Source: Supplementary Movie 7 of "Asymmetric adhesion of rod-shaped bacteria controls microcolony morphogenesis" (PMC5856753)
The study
The authors follow the rod-shaped bacteria Escherichia coli and Pseudomonas aeruginosa as they divide on a surface, and use force microscopy, laser ablation and simulations to ask how adhesion to the surface and cell elongation together shape a microcolony.

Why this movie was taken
It is part of the force microscopy of growing microcolonies. E. coli (strain not given in the caption; probably wild type) grow confined between a rigid agarose pad and a soft (4 kPa) polyacrylamide gel with 200 nm fluorescent beads embedded below its surface. Bead displacements, measured against the first frame, are used to calculate the stress on the gel. Single panel: grey is the image of the bacteria (phase microscopy according to the methods); red arrows are the calculated force vectors that bacteria exert on the gel, drawn on a regular grid. It is the same microcolony as Supplementary Movie 6, which shows a stress map. One image every 3 min, 64 frames. No clock or scale bar is visible in the frames seen.

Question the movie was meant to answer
Where, in which direction and how strongly do bacteria exert force on the gel over time?

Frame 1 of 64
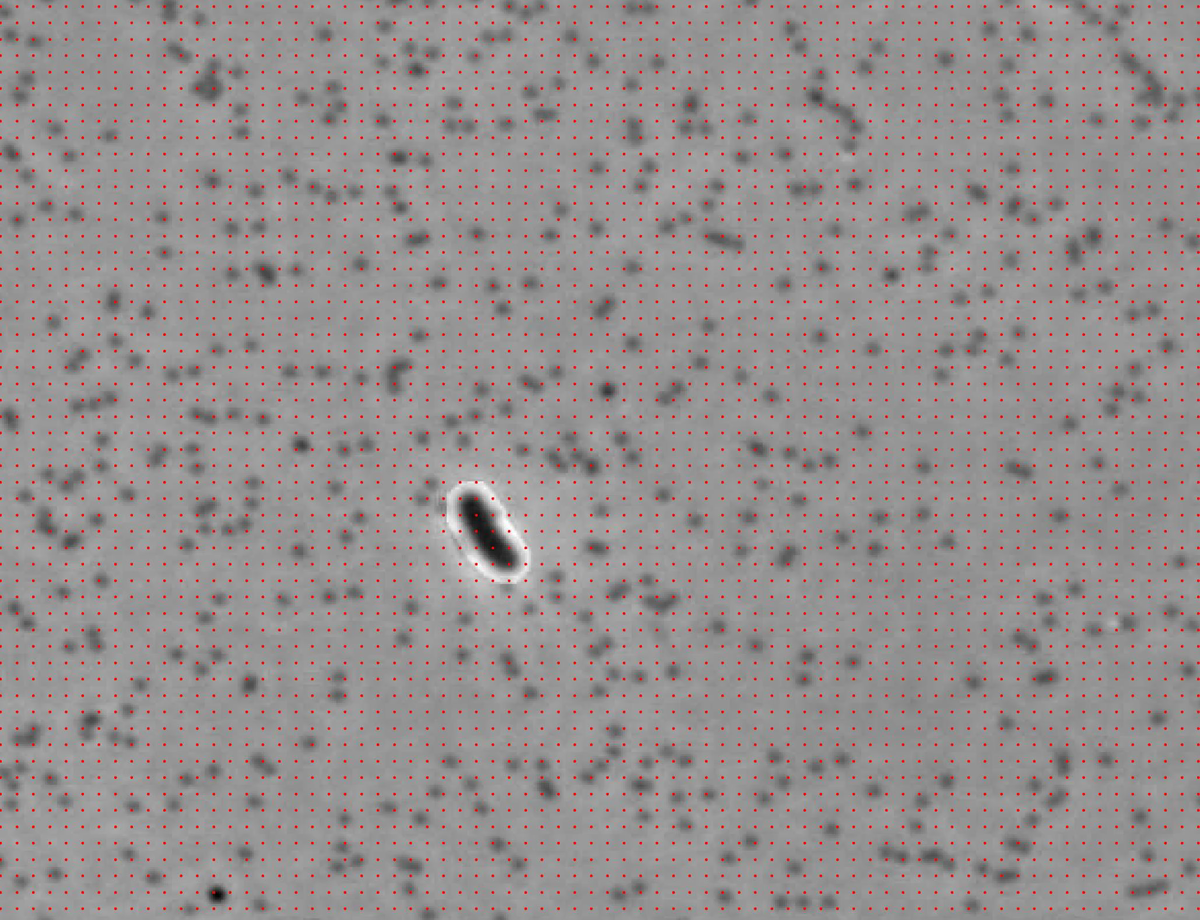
A single E. coli cell, held between a rigid agarose pad and a soft elastic gel, is the founder of the microcolony to come. Rod-shaped E. coli grows by inserting peptidoglycan along its side wall under turgor, so it lengthens at nearly constant width until the FtsZ-based division machinery splits it at mid-cell. In other work, fimbriae and other surface adhesins anchor such cells to surfaces. Where an anchored envelope must slide as it lengthens, adhesion should resist, and growth should load the gel in shear. Daughters pushing end to end on one another should add to that load. The beads embedded in the gel, probably the small scattered spots around the cell, report this deformation, from which the forces are calculated.

The founder is a short, slightly bent rod with no neighbours in view, so no other cell is pushing on it. A faint indentation on one flank might be an early division site, but one frame cannot separate that from simple curvature. The force vectors are bare grid points everywhere, even under the cell, because this frame is the reference for bead displacement. They therefore do not show that the cell is force-free: any stress already present from attachment or confinement is subtracted, and later vectors will report only change from here.

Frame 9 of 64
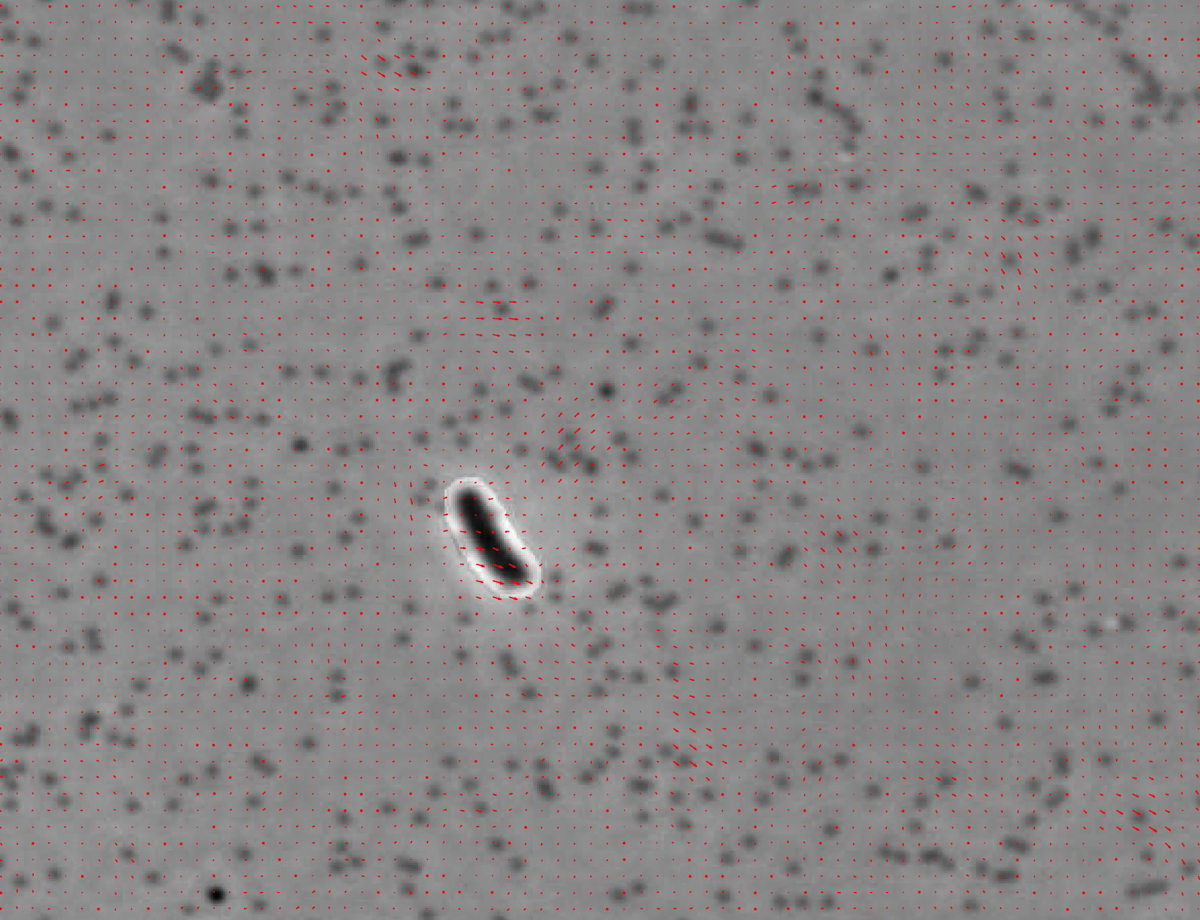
The founder is elongating without dividing: over eight frame intervals it lengthens by nearly 30% (about 2.6 to 3.4 µm) at near-constant width, as expected of side-wall insertion under turgor. That takes 24 min at the stated 3 min per image, or 40 min by the clock printed on the stress movie of the same colony. Either is slow for E. coli, perhaps because the cell is still adapting to confinement. One pole advances several times farther than the other, so the less mobile end is probably held more firmly, possibly by adhesins concentrated there, though uneven friction with the pad or gel would look similar. No constriction has formed, so the earlier flank indentation was more likely curvature.

Vectors lengthen beneath the advancing half only in the last few frames. They run oblique to the cell axis, which suggests bending or sideways drag rather than a simple axial push. However, patches of similar size appear in cell-free gel, several centred on spots, and are probably bead-tracking error. The cell's traction is therefore barely above the noise, and its direction is provisional.

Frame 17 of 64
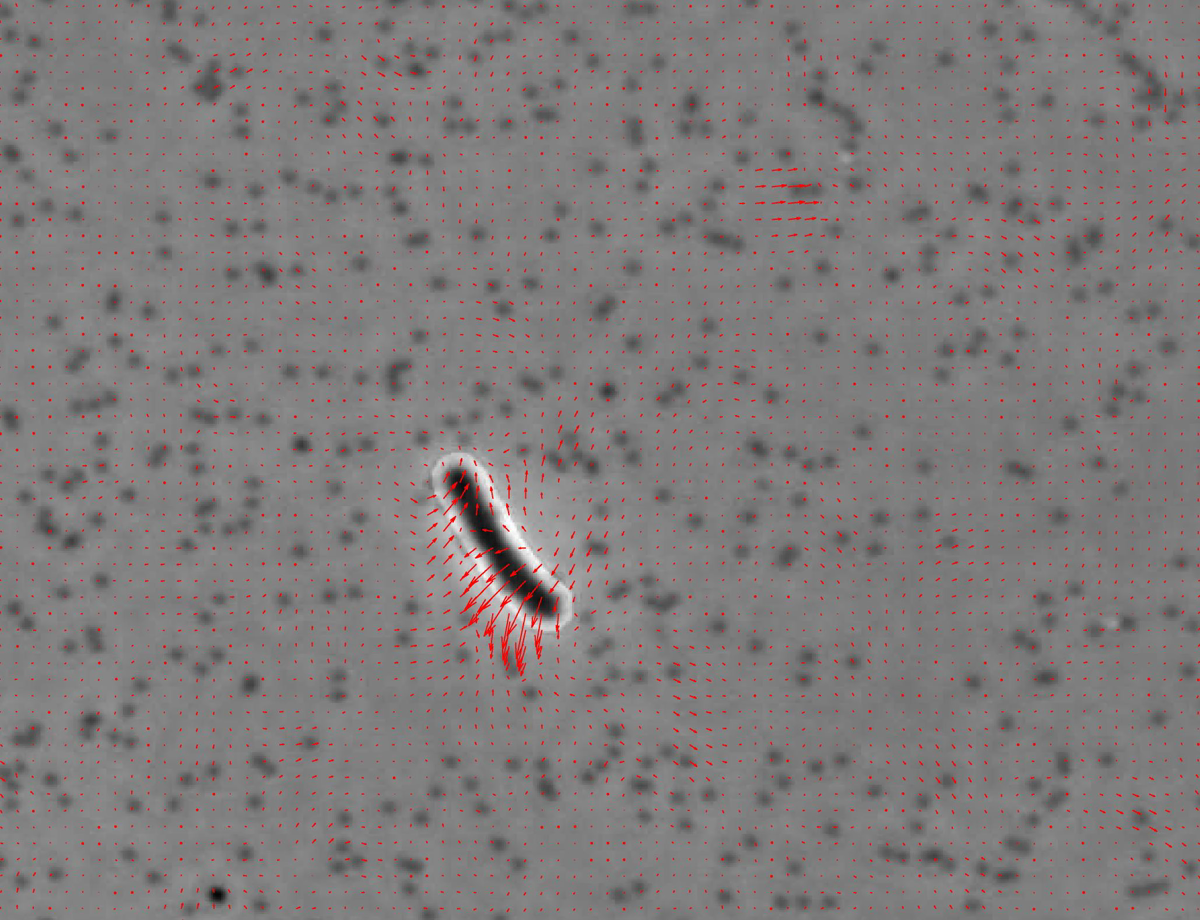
The founder now loads the gel well above the tracking noise as it elongates by about two thirds (roughly 3.4 to 5.7 µm) in eight frames without a visible constriction. This is twice as fast as before, consistent with recovery from an earlier lag. One pole keeps advancing while the other stays nearly still until frame 14; the roles then reverse briefly, as the held end shifts outward in frames 15–16 while the mobile end almost stops. This supports the idea of a more firmly held end and suggests that its hold then partly gave way, perhaps as adhesins detached or the gel yielded.

Traction rises clear of the background by about frame 11 and levels off from frame 13, near 55 Pa in the stress map of the same colony. The strongest vectors lie beneath and just outside the convex flank of the advancing half, pointing outward across the long axis. After the held pole moves, weaker vectors there point roughly the opposite way. Elongation against uneven adhesion could bow the rod and push its flank sideways, although wedging into the confining gel could look similar. Near the advancing pole, vectors swing from forward to sideways, so local directions remain uncertain.

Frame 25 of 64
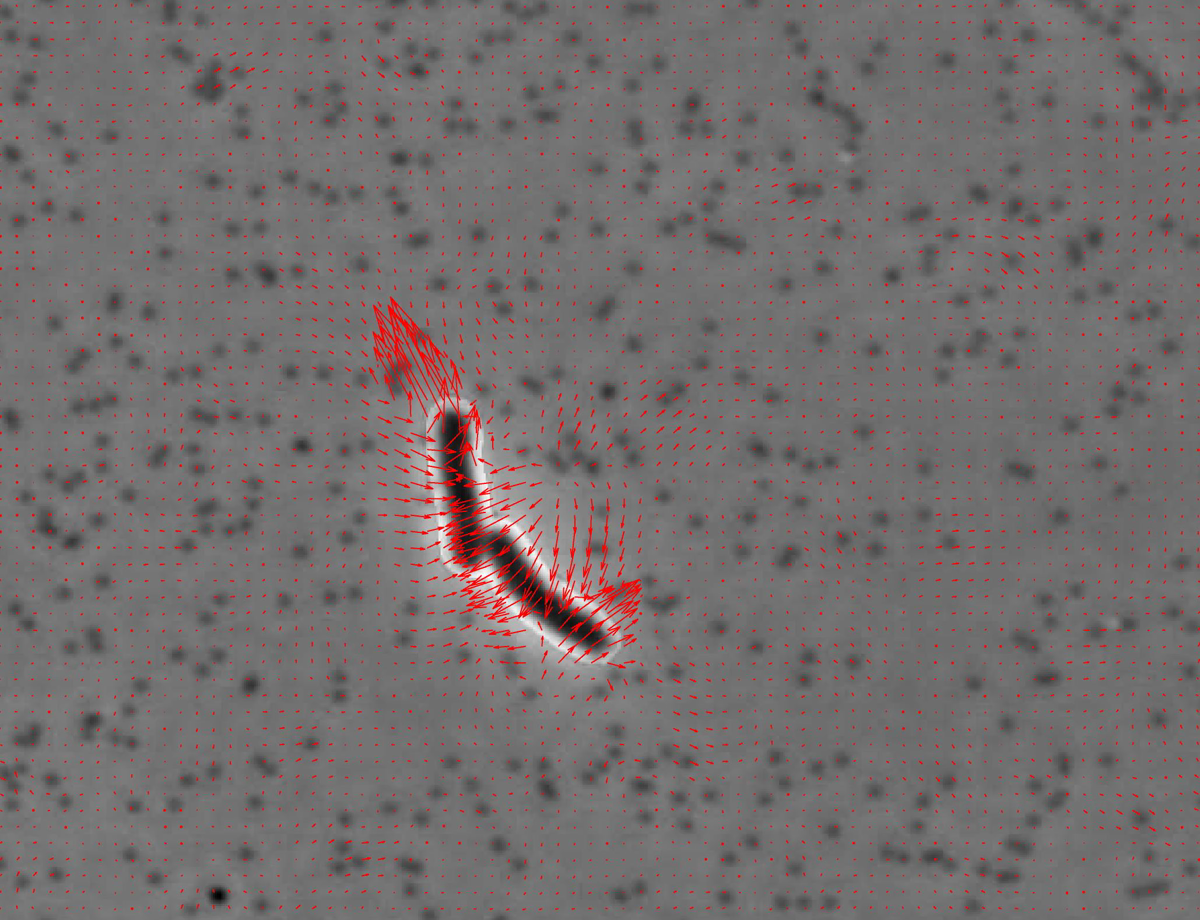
The founder has divided, and its daughters have buckled at the junction as they elongate against anchored or frictionally held outer ends. A mid-cell constriction, the expected product of FtsZ-guided septum building, is visible by frame 20. The chain stays nearly smooth until frame 22, then kinks sharply by frame 24. By frame 25 the new poles are slipping past each other, so the wall between the daughters has probably separated. Combined length rises by roughly three quarters over the interval.

The load on the gel spreads to the ends. The founder's outward push on its convex flank persists, weakening somewhat by frame 24, and strong vectors join it at the old poles, first at the more mobile one (frames 21–22), then at the formerly held one (frames 23–24). That held pole advances early but hardly moves from frame 22 to 24 while its cell pivots, consistent with adhesion there. Its load more than doubles during the kink, to about 140 Pa, so this buckling does not simply unload the gel; pivoting about a gripped pole would twist it. Vectors at the junction point roughly opposite to those at the poles, as in bending.

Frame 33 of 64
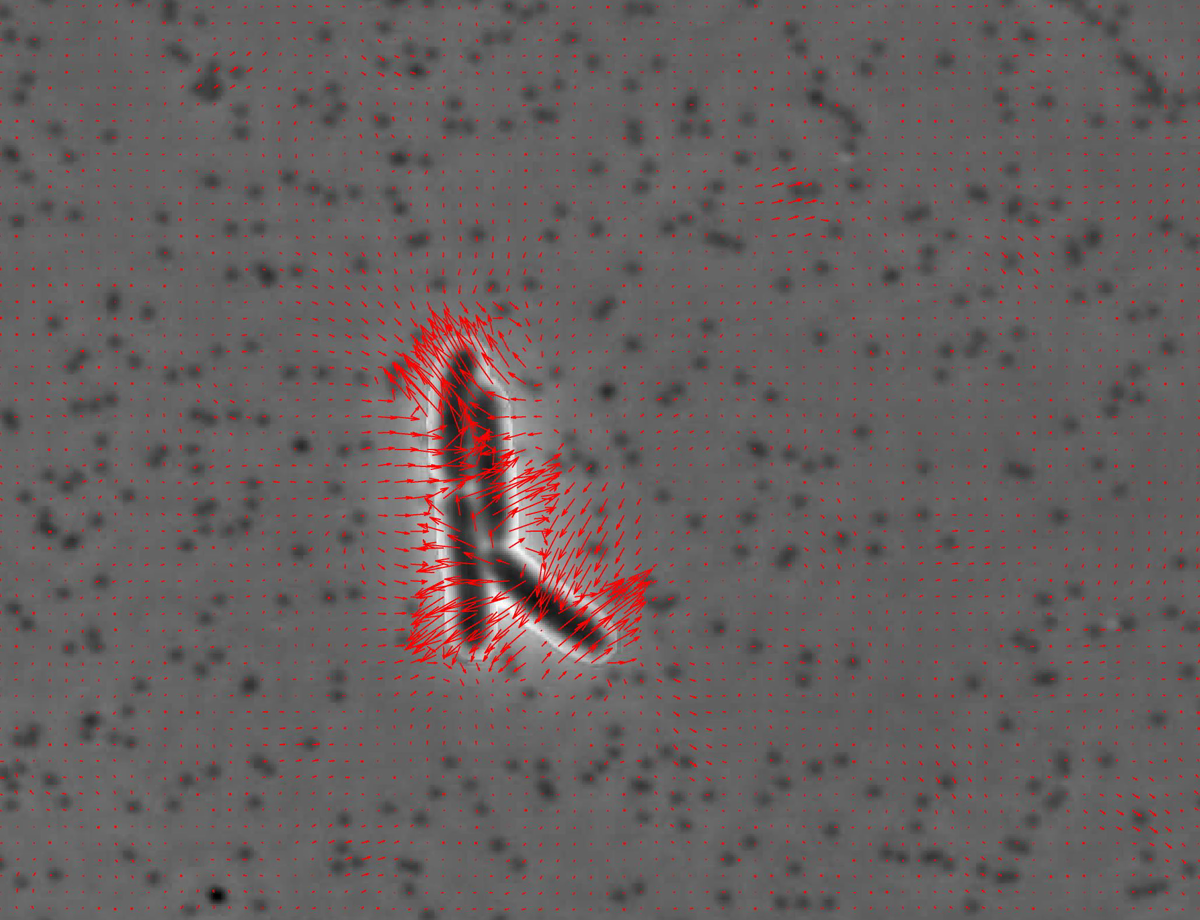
The microcolony is turning from a bent chain into a compact, partly side-by-side group. Both daughters have divided nearly in step by frame 28, giving four cells, and the two inner cells slide past one another as they elongate. One reaches alongside the cell carrying the founder's once-held pole, while the other extends in the opposite direction. Sideways slip at freshly separated poles probably relieves end-to-end compression that a straight file would have to bear.

The founder's two old poles have swapped behaviour: the formerly held one advances steadily, whereas the formerly mobile one barely moves as its cell lengthens inward. Strong vectors persist at that stationary pole, with opposing ones off the same cell's inner end, consistent with polar anchorage resisting rotation. By frame 33, large vectors fan outward around the colony's extremities and others point inward along one flank. The patch first seen at the once-held pole keeps a nearly fixed place and strength until frame 32 while the pole slides past it. A grip point left on the gel beside the passing cell could do this, as could a bead-sampling error.

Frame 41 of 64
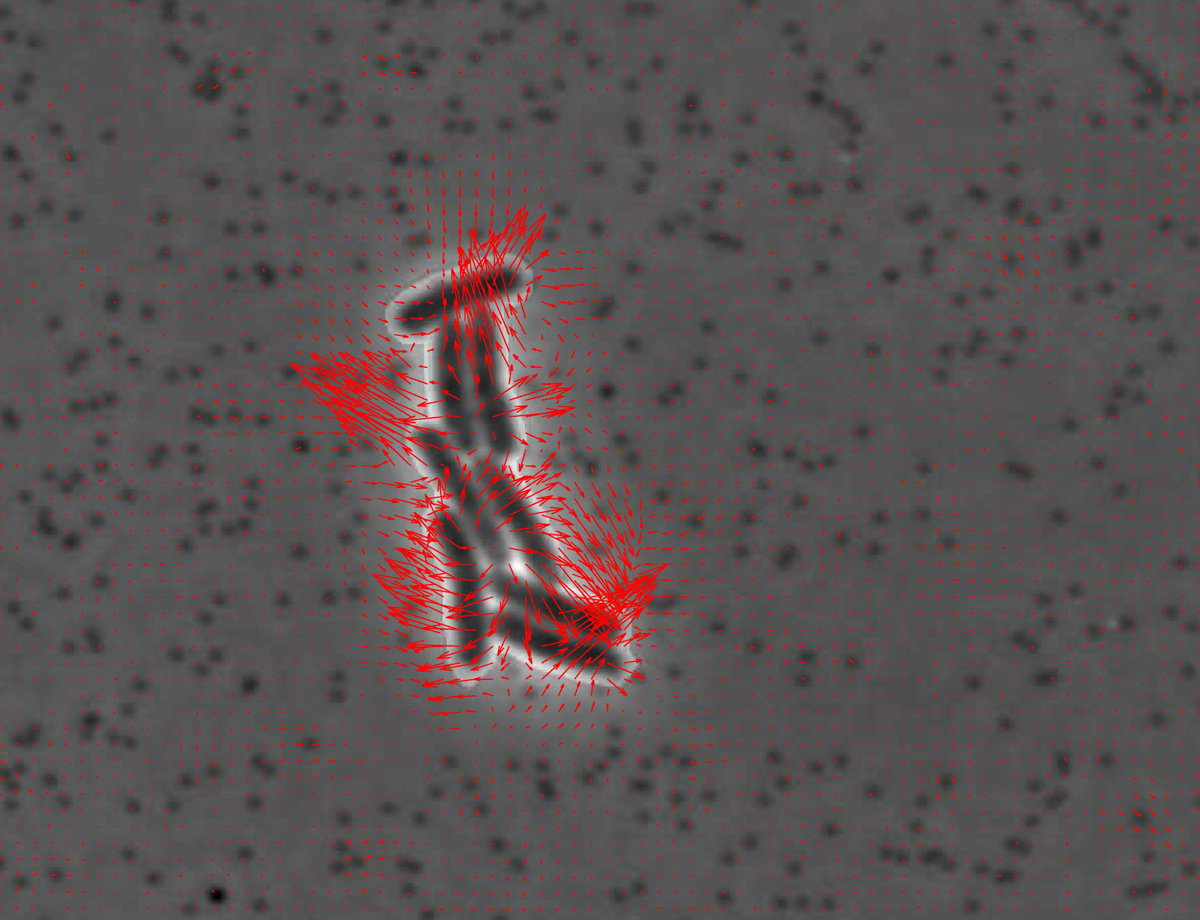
The microcolony goes from four cells to eight, and folding at fresh division sites redistributes the load on the gel. The cell at the colony's tip bends and divides by about frame 36; its outer daughter then swings across the ends of the two cells behind it, forming a cap. The oblique cell separates by frame 38, and its daughters slide side by side by frame 40 while their outer pole stops advancing. The remaining divisions are clear by then, and the middle pair has tilted.

The strongest early load, about 165 Pa at frame 35, pushes outward and obliquely at the nearly stationary pole beside the oblique cell. Vectors at the oblique cell's own outer pole point outward along its axis and peak at frame 37. Both loads halve at frame 38 as the oblique cell kinks apart, and the oblique group partly reloads by frame 39. That sequence fits axial compression stored by growth against polar adhesion or friction and released by buckling. However, load under the distant cap falls in the same frame, so a colony-wide change may contribute.

By frame 41 strong vectors push sideways, especially where a tilted cell's pole protrudes from the flank. The largest lie just off that flank and tripled within one frame, so their magnitude is doubtful.

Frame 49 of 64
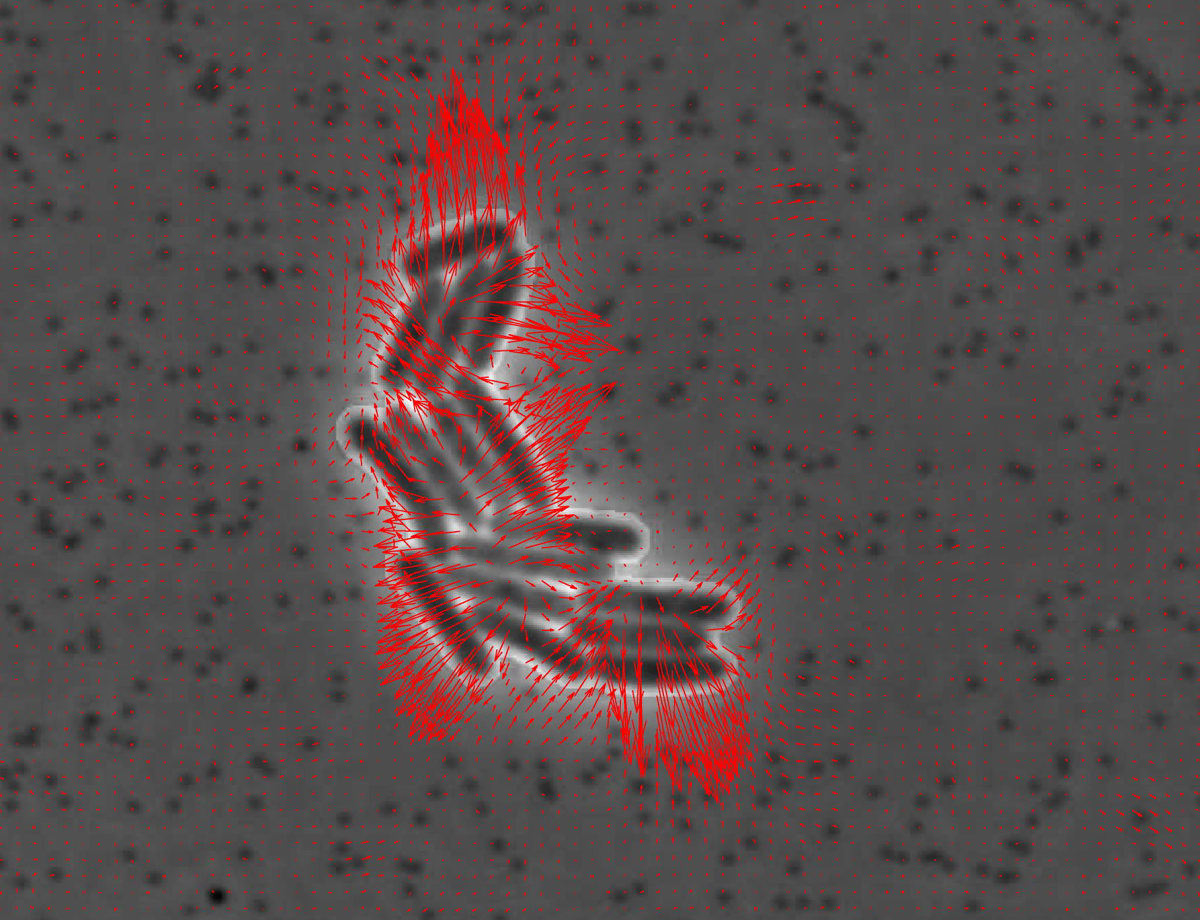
The colony reaches sixteen cells as another nearly synchronous round of division lets its rods fold into side-by-side stacks. The middle pair lengthens almost straight until frame 44, then its lower daughters swing round by frame 45 to lie along the oblique group. The cap cell wraps smoothly over the cells beneath it at frame 45, then kinks and splits, leaving one daughter across the tip and one along the flank. The long flank cell has divided and buckled by frame 48.

Much of the load again follows compression and release. Vectors at the middle pair's outer poles are strong at frame 44 and fall once those cells fold; outward push along the undivided flank cell weakens as it breaks at frame 48, though it recovers partly by the next frame. Two poles protruding after folding carry only small vectors, suggesting they slide with little adhesion, although sparse beads could miss local traction. Outward load stays high at the lower stack's outer corner from frame 43, and in the last two frames it builds sharply at the cap, to nearly 200 Pa. The doubtful flank patch from frame 41 has faded to about a third by frame 44.

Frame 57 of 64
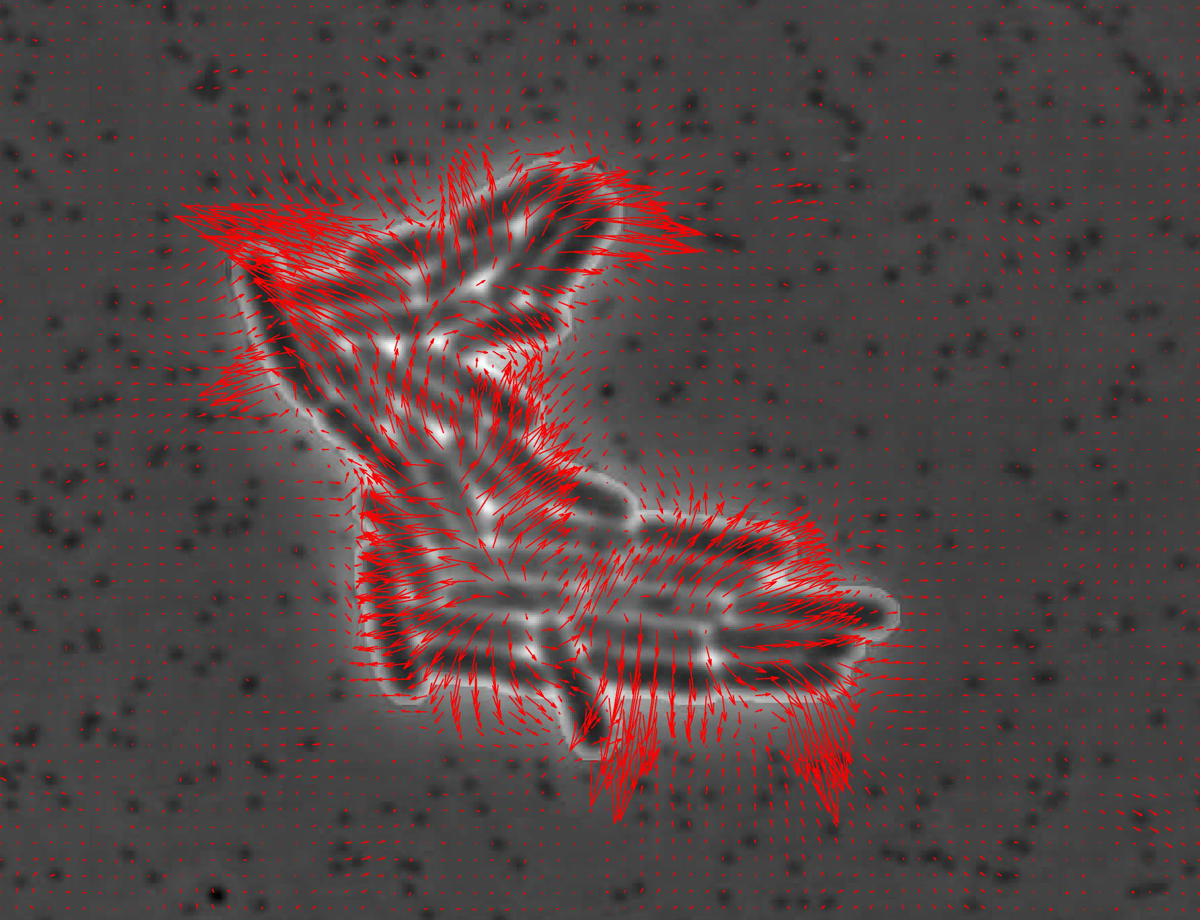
The microcolony undergoes another round of division, giving roughly thirty cells, and relieves crowding by fanning open as well as folding. The tip group swings toward the concave flank while the long cells on the opposite flank push outward, and gaps open where stacks diverge. Along the lower edge, a bent file breaks by frame 52; one short daughter is then squeezed out and turned almost perpendicular to the stack by frame 57. At that stack's end, another cell rotates across the poles behind it, with outward vectors consistent with being pushed from its side.

Load under the cap more than halves at frame 51 as that group begins to tilt, again suggesting stress release by rotation. The protruding flank pole, weakly loaded before, gains strong outward vectors by frame 53 and loses most of them by frame 55, consistent with intermittent grip. By frame 57 new vectors run from beneath the neighbouring rows toward that pole, so the crowd behind it now seems to bear the load. A surge of outward load ahead of the lower stack and at the tip is confined largely to frame 55, so it is either a brief slip or a tracking error. The patch beside the expelled daughter predates its protrusion and stays in place, so that cell alone cannot cause it.

